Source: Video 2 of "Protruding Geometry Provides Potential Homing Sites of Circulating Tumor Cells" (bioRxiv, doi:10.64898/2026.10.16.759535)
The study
The authors perfuse suspended tumor cells through PDMS-on-glass chips shaped like a branching vessel network, with no endothelial lining, and film how the cells behave in channel segments of different shape. Channels are 100 µm deep; the cell suspension (2 × 10^6 cells/mL) is pumped at a constant 20 µL/min at 37 °C.

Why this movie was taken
It covers a curved channel segment, one of several channel shapes examined. Left panel: bright-field. Right panel: red fluorescence (561 nm) of the same field of view. The cells carry H2B-mCherry, a histone label that marks nuclei. The caption does not name the cell line; the methods describe H2B-mCherry clones of NCI-H69, a human small-cell lung cancer line grown in suspension, so this is probably the line. No knockdown is mentioned. Recorded with a smartphone on an inverted microscope at 30 frames per second; the caption says it is shown at real time. No clock, scale bar or flow arrow is visible in the two frames checked, so total duration, scale and flow direction are unsure.

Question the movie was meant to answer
How are perfused tumor cells distributed in a curved channel under continuous flow, and does this change over time?

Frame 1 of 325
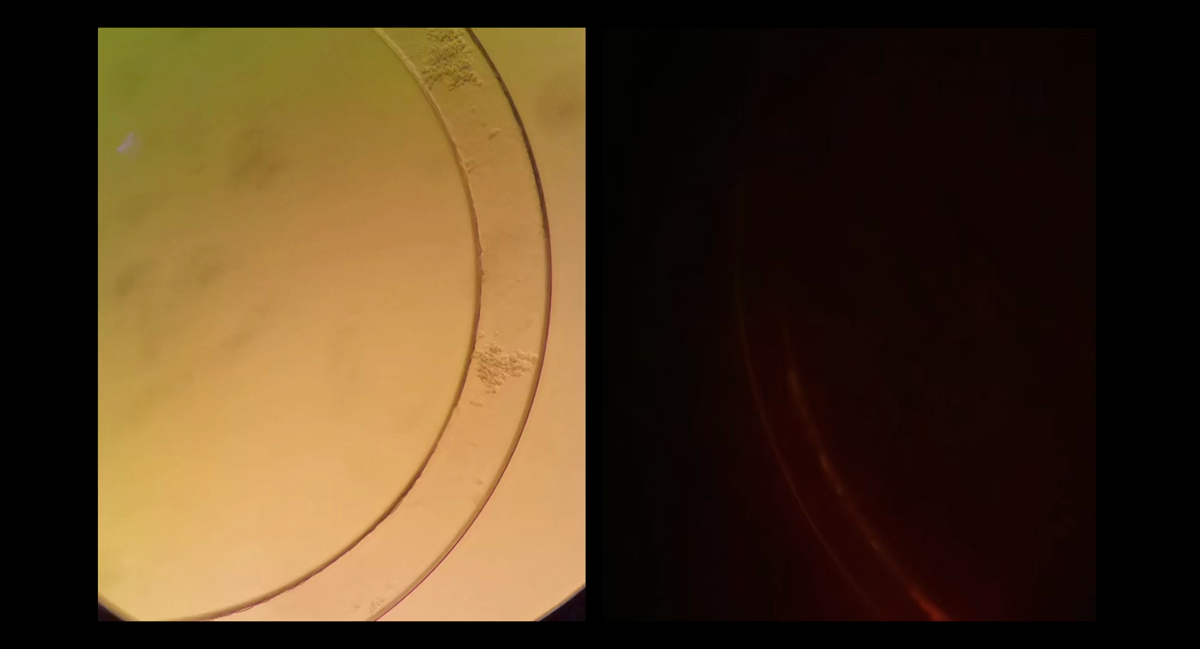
Suspended tumor cells, probably NCI-H69 small-cell lung cancer cells, are being pumped through a curved, vessel-shaped channel. With no endothelium, there are no selectins or other endothelial receptors to capture them, so their distribution depends on flow, cell–cell adhesion and any sticking to the bare or protein-coated wall. NCI-H69 normally grows as floating aggregates held together by cell–cell adhesion, so clusters can form before perfusion or by collision within the chip. In laminar flow, cells travel fastest mid-channel and slowest at the walls, and a bend adds asymmetry between its inner and outer sides. The experiment asks whether cells spread evenly here or gather, and whether that changes.

The population is already uneven. Bright-field shows two loose, many-celled clusters spanning much of the channel width, one reaching the inner wall, with only scattered cells or small groups between them. Their individual cells look sharp, so the clusters may be slow or held, but one frame cannot tell arrest from transit. H2B-mCherry gives no distinct nuclei. Its beaded streak beside a thinner arc could be moving nuclei smeared during exposure or light scattered at a wall, and the arcs bow the opposite way from the bright-field channel, so I cannot match signal to clusters.

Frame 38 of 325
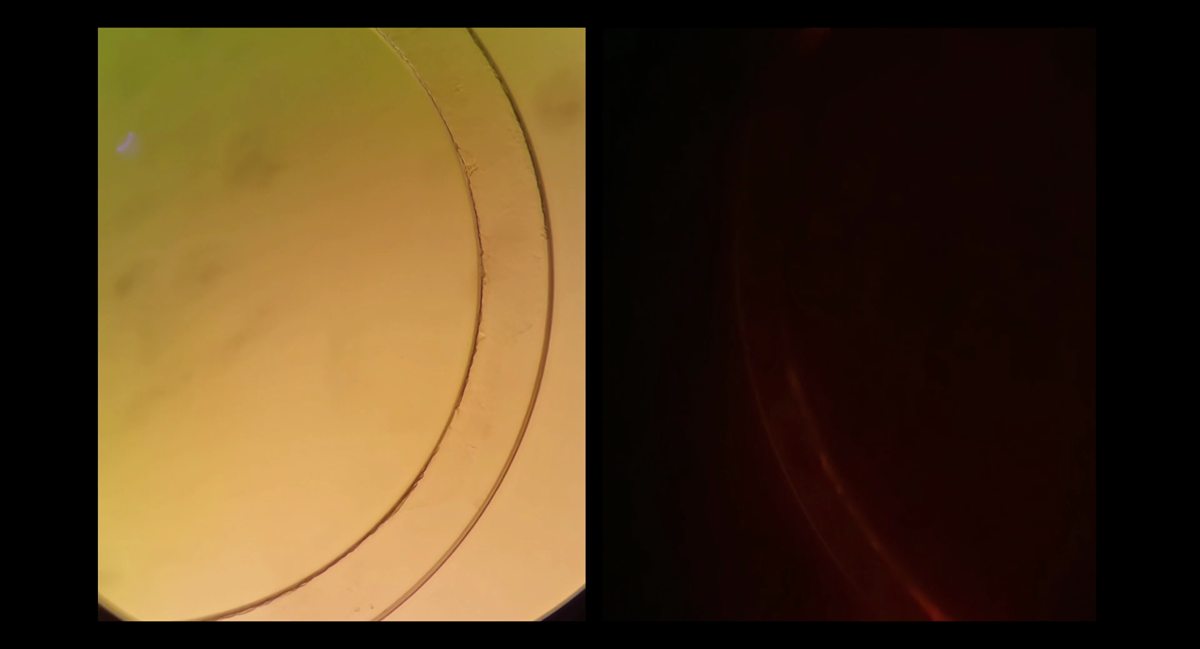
The tumor cells are being carried through the bend as clusters, from the upper end toward the lower, so the two clusters were in transit and not held. Within the first three frames both shift downstream by about 1.4 lumen widths. Each stays together while its outline changes, as expected of cells that adhere to one another and tumble in shear. More clusters follow, blur with speed, and have cleared by about 0.3 s; a compact one flashes past at about 0.5 s, and after that only small faint groups cross. Convection explains this, since crawling is far too slow. The lumen is only about ten cells across, probably 100–150 µm, so the clusters move at a few millimetres per second. That is slower than 20 µL/min would give in one such channel, as it should be if branches share the flow.

A few small bodies remain on the inner wall, including one clump in the upper bend. They are probably cells or debris stuck nonspecifically, though nothing visible has accumulated there: every cluster seen so far passed without lodging.

The beaded mCherry-channel streak also keeps its position, ruling out my suggestion of moving nuclei; wall-bound labelled cells or light scattered at the wall remain possible. A faint new signal at the field's top edge could be arriving cells, but is too brief to assign.

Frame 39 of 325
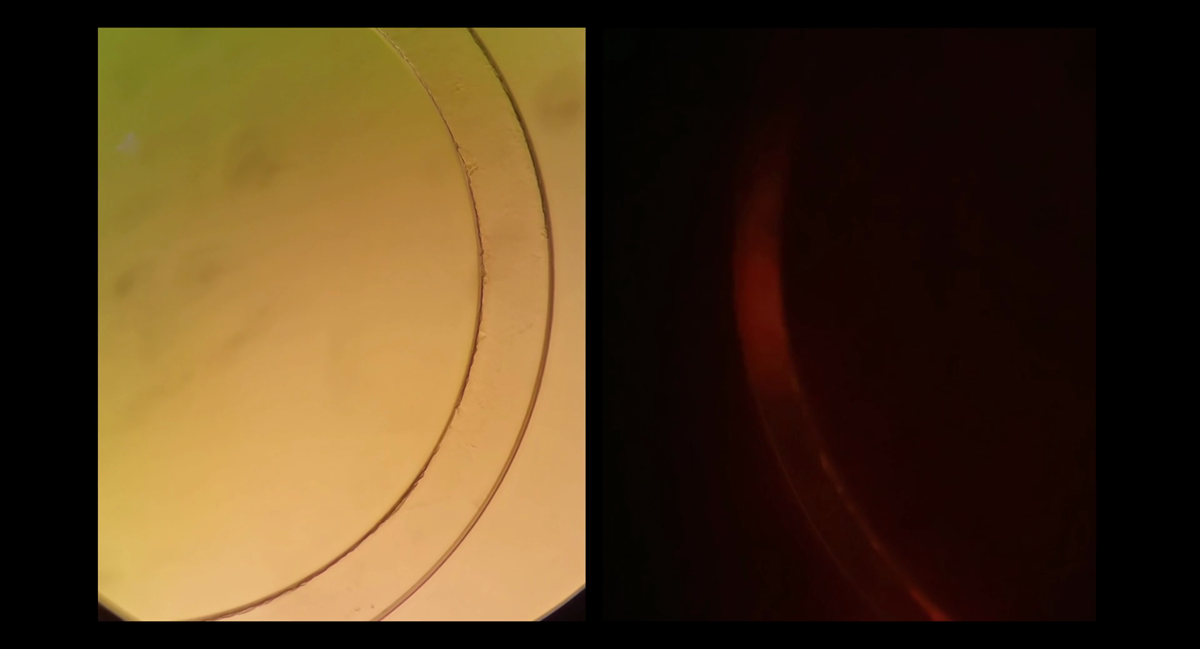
A dense group of H2B-mCherry-labelled tumor cells is now passing through the bend. In one frame its nuclear signal fills several channel widths of a lumen that was dark, and its edges follow the two arcs, so those arcs are the channel walls. The beaded streak along one wall does not brighten, arguing against a change in excitation. The faint signal noted at the upper end was probably this group entering, which puts flow from there into the bend, the same sense as in bright-field. Its nuclei blur into one band with tapering ends, probably a cluster or cell-rich slug smeared during exposure. It spans the lumen with no clear inner or outer bias.

Its front advances about nine lumen widths in about 33 ms, far faster than the bright-field clusters moved. Either this channel carries much more of the pumped flow at this moment, or the recording skips time or is sped up here.

Bright-field shows no matching cells, and its channel curves the opposite way, so the panels are probably not synchronous views.

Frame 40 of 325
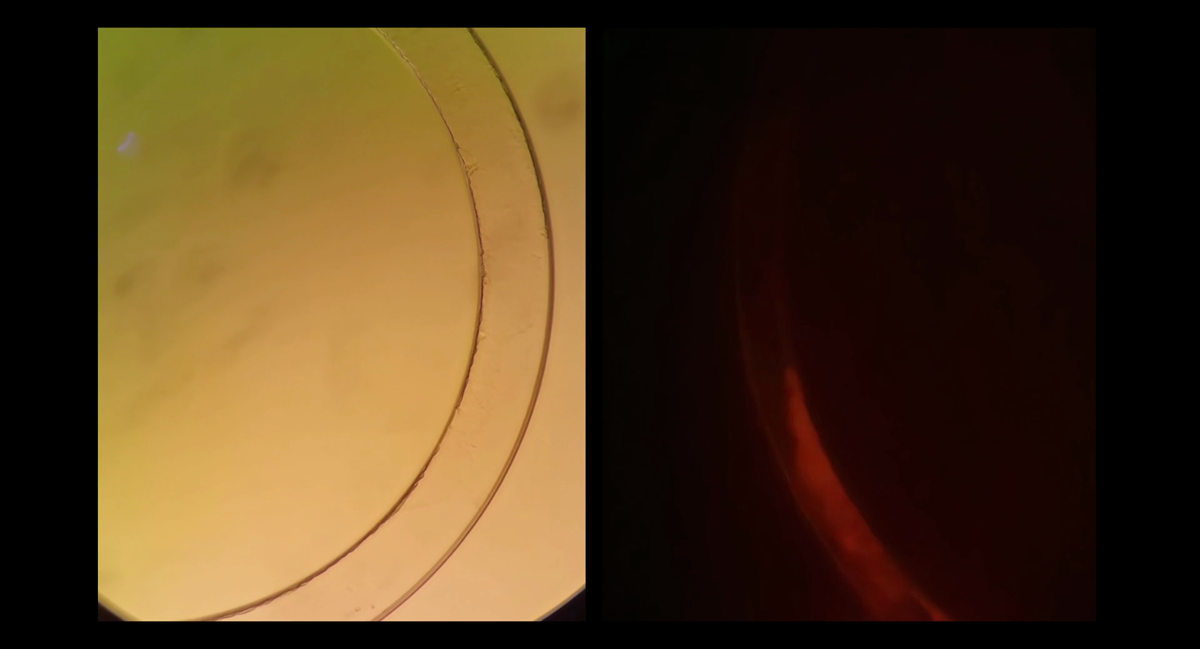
The tumor-cell group has been carried on around the bend, supporting flow from the upper end toward the lower: the H2B-mCherry signal has left the upper channel and now fills the lower part, a shift of several channel widths in one frame. A separate group arriving is possible but less likely. The vacated lumen is dark, so few or no labelled cells were left behind.

I reported no inner or outer bias, but one now shows: the trailing cells taper along the inner wall, leaving the outer side dark, while farther downstream the group fills most of the lumen. Slower near-wall flow could draw out such a tail, though an irregular or tilted cluster would look the same. One passage does not establish a preference for the inner wall.

The signal is now mottled with an uneven edge, suggesting a cohesive aggregate rather than evenly dispersed cells. It is less blurred, perhaps from slower motion or better focus. Bright-field shows no matching cluster.

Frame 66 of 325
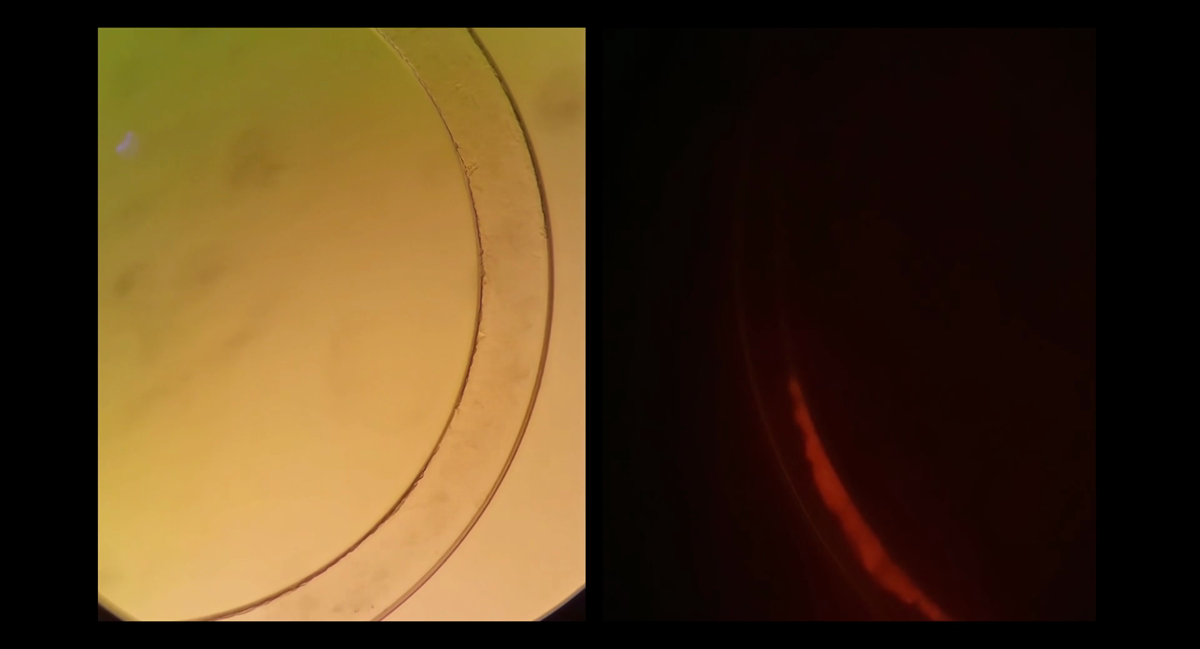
The tumor-cell group is now held, or nearly held, against the inner wall while its lumen-facing side thins. Over about 0.9 s at the stated rate its upstream tip barely moves, although free cells should travel many times its width in that time. Its H2B-mCherry signal loses roughly a quarter of its area, most of it in the first 0.1 s, and narrows to a lumpy-edged band as the outer lumen opens. The lumps facing the lumen slide downstream by about a quarter of the lumen width, while the cells along the wall hardly shift.

That gradient is what drag on a soft, wall-bound mass should produce: flow strips or shears the exposed cells, while those at the wall hold. Compaction toward the wall could add to the narrowing. Without endothelium, retention would rest on wall contact plus cell–cell adhesion. Inner-wall slow flow is not an obvious explanation, since in slow laminar bends shear is higher there; a model of curved microvessels finds the same [PMC11163055].

This corrects my reading that the whole group was being swept downstream, and the earlier jump may include an edit or time skip. The inner-wall bias now persists, but in one aggregate. In bright-field, a burst of blurred cell groups crosses the lumen at the end of this interval and does not lodge, so flow is running there.

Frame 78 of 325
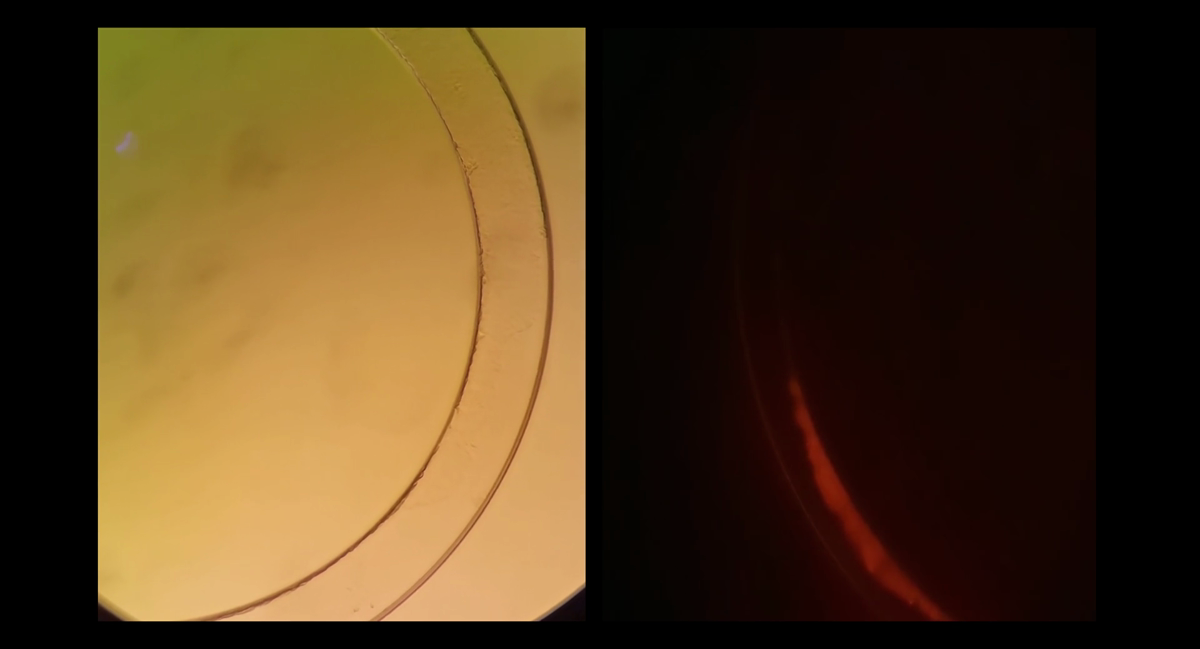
The tumor-cell aggregate has settled into a nearly steady state against the inner wall. Over about 0.4 s at the stated rate, its upstream tip and the lumps along its lumen-facing edge stay in place, and the H2B-mCherry band barely narrows. The quick thinning reported earlier has therefore almost stopped. If flow had been stripping cells, the loosest are probably gone, and the remainder resists through cell–cell adhesion and nonspecific wall contact, with a lower profile that catches less drag.

A local drop in flow would also leave the aggregate still, and the fluorescence panel cannot exclude it, because no labelled cells are seen passing through the dark lumen. Nor do cells arrive to enlarge the aggregate. In bright-field, faint lumen bodies change or disappear while those on the inner wall stay put, so flow continues there, but the apparent mismatch between panels prevents me from applying that to the aggregate.

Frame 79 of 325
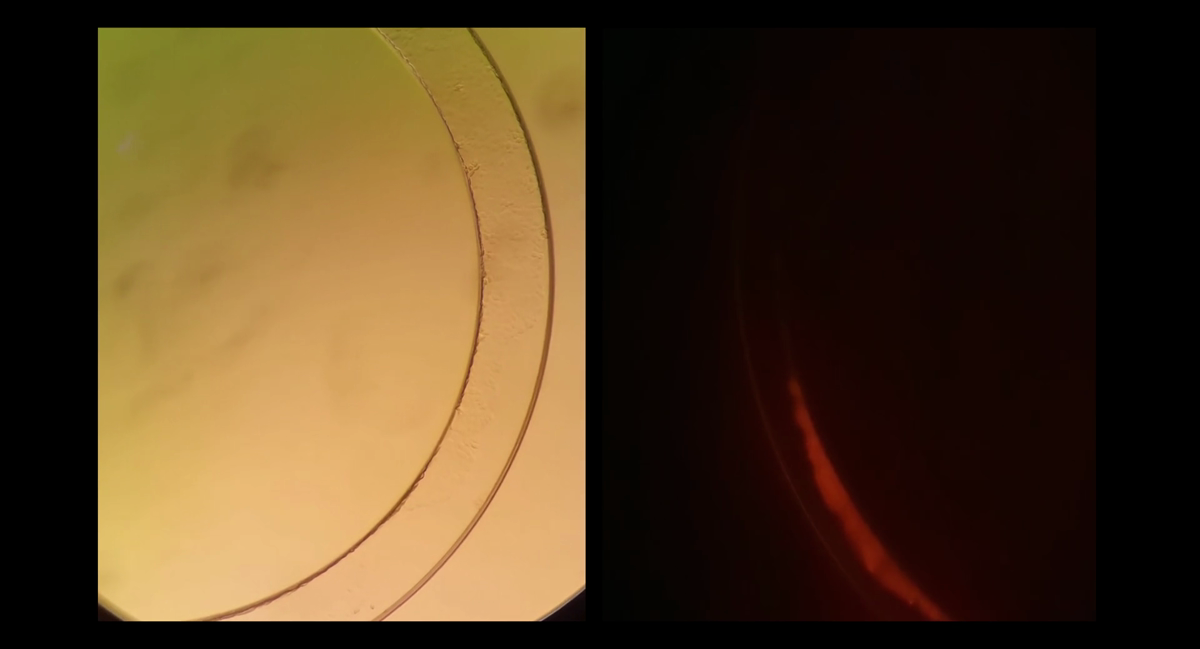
The floor of the bright-field channel is now covered with cell-sized bodies, but this is not a wave caught in the act of arriving: the recording has probably skipped time. The background brightens in one frame and stays brighter, as it would if filming had been stopped and resumed. The bodies fill the upstream lumen from wall to wall, end along a slanting edge in mid-bend, and continue beyond it only as a sparser strip on the inner side.

Some faint marks from the previous frame match bodies at the same places, so part of this layer was there before. The rest either settled and stuck during the skipped time or came into view as the focus changed. They are probably tumor cells or their remnants held on the protein-coated or bare surface without specific receptors. In a laminar stream, the layer next to the floor moves slowest, so cells that touch down there feel the least drag.

The H2B-mCherry-labelled aggregate keeps its tip and lumpy edge, with no visible gain or loss of cells. That agrees with stable retention, though slowed flow remains possible.

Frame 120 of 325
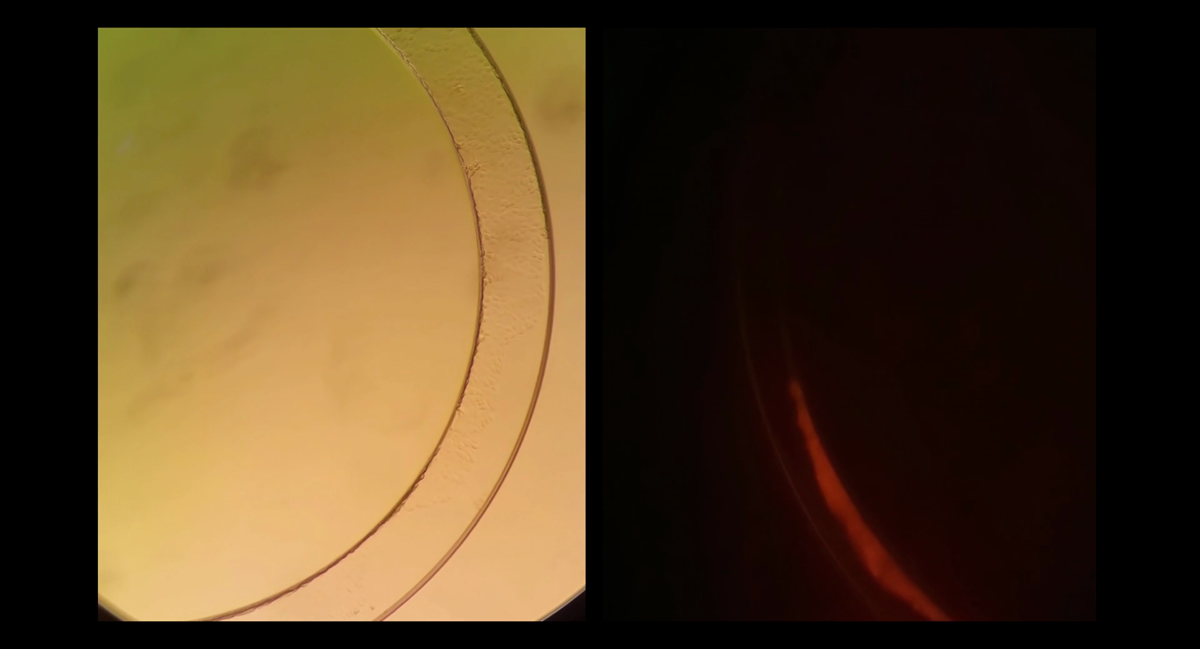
The tumor-cell aggregate stays held against the inner wall for about another 1.4 s at the stated rate. Its upstream tip and the lumps on its lumen-facing edge keep their places, and the H2B-mCherry band narrows at most very slightly, so little or nothing is now being stripped away. At the pumped rate, free cells should cross the field many times in this interval. Longer retention therefore favours a cohesive mass anchored by cell–cell adhesion and nonspecific wall contact. No labelled cells visibly arrive or leave, however, so locally slowed or stopped flow is still not excluded.

In bright-field, the small bodies in the lumen and on the inner wall also hold their positions, while the finer texture sharpens in place. That strengthens the view that they are cells or debris resting on or stuck to the chip surface, and gives no evidence of a new wave. Neither panel shows a moving cell that would confirm continuing flow.

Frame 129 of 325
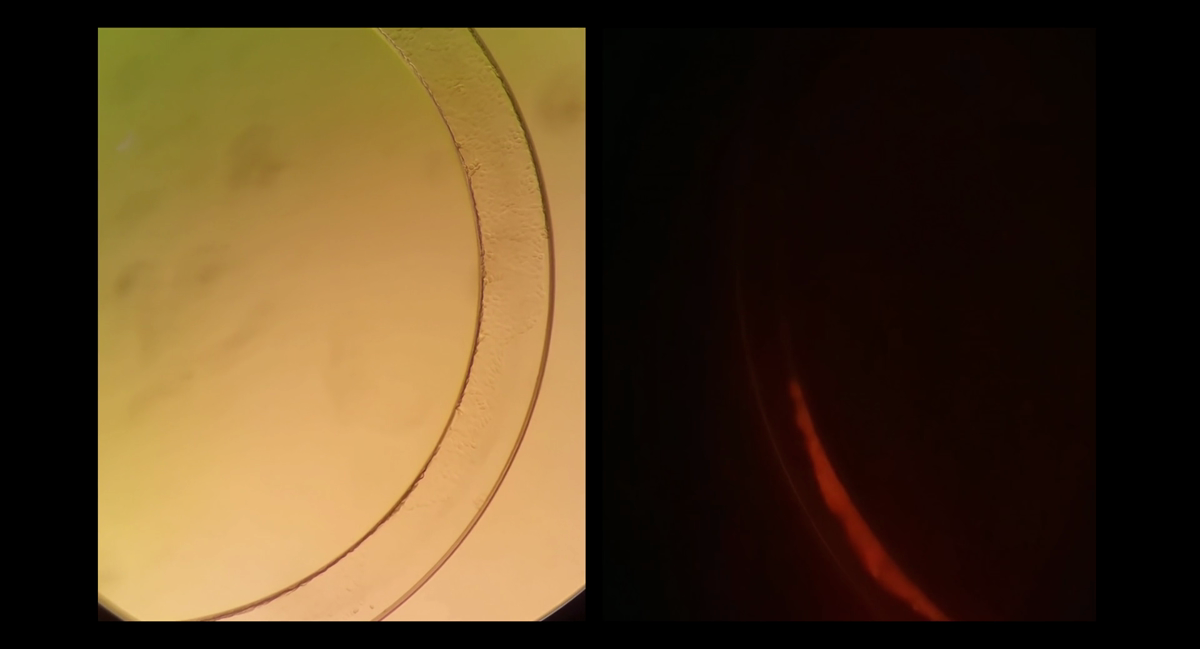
A thin stream of suspended cells probably crosses the bright-field bend at the end of this interval: for one frame, faint smears line up along the middle of the lumen, clear of both walls. Mid-channel is where laminar flow is fastest, so cells there are drawn into streaks and pass too quickly to lodge. This is the first sign since the floor layer appeared that fluid is still moving. The clumps on the inner wall and the bodies on the floor keep their places beneath it, so they are bound well enough to resist that flow.

The H2B-mCherry aggregate does not visibly change over about 0.3 s at the stated rate. Its upstream tip, the lumps facing the lumen and the width of its band all stay the same, so no net loss or gain of cells can be seen. The slight narrowing I suspected earlier does not continue, which fits a remainder whose cell–cell adhesion and wall contact withstand whatever drag is present. No labelled cell moves in that panel, where a local stall would look the same.

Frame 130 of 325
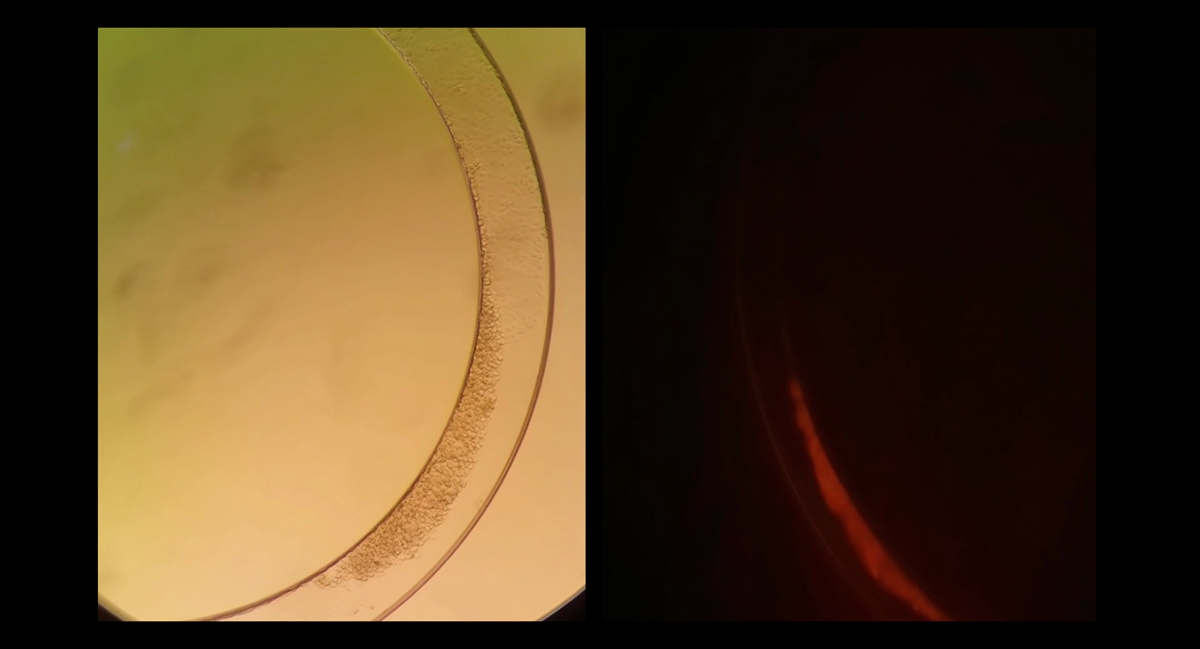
A dense, many-layered aggregate of tumor cells now lies against the inner wall in bright-field, where one frame earlier there were only faint bodies. It tapers upstream into a thin row of wall cells, widens downstream to more than half the lumen, and leaves the outer side clear. Its rounded cells touch closely, as expected for cell–cell adhesion, with a ragged lumen-facing edge where cells are probably held less firmly. It occupies the inner strip that was already lined with small bodies, which may have given incoming cells something to grip.

Tumor cells could not attach and pack like this in 33 ms. Either a preformed aggregate was swept in or an edit skipped its build-up; sharp cells do not prove it is held, and one frame cannot decide.

The H2B-mCherry aggregate does not change, so the panels are not synchronous. It has a similar taper and inner-wall position, but mirroring cannot make the two views one: relative to its width, the labelled channel bends about half as sharply. These are probably two different bends, so inner-wall bias now appears in both, as separate examples.

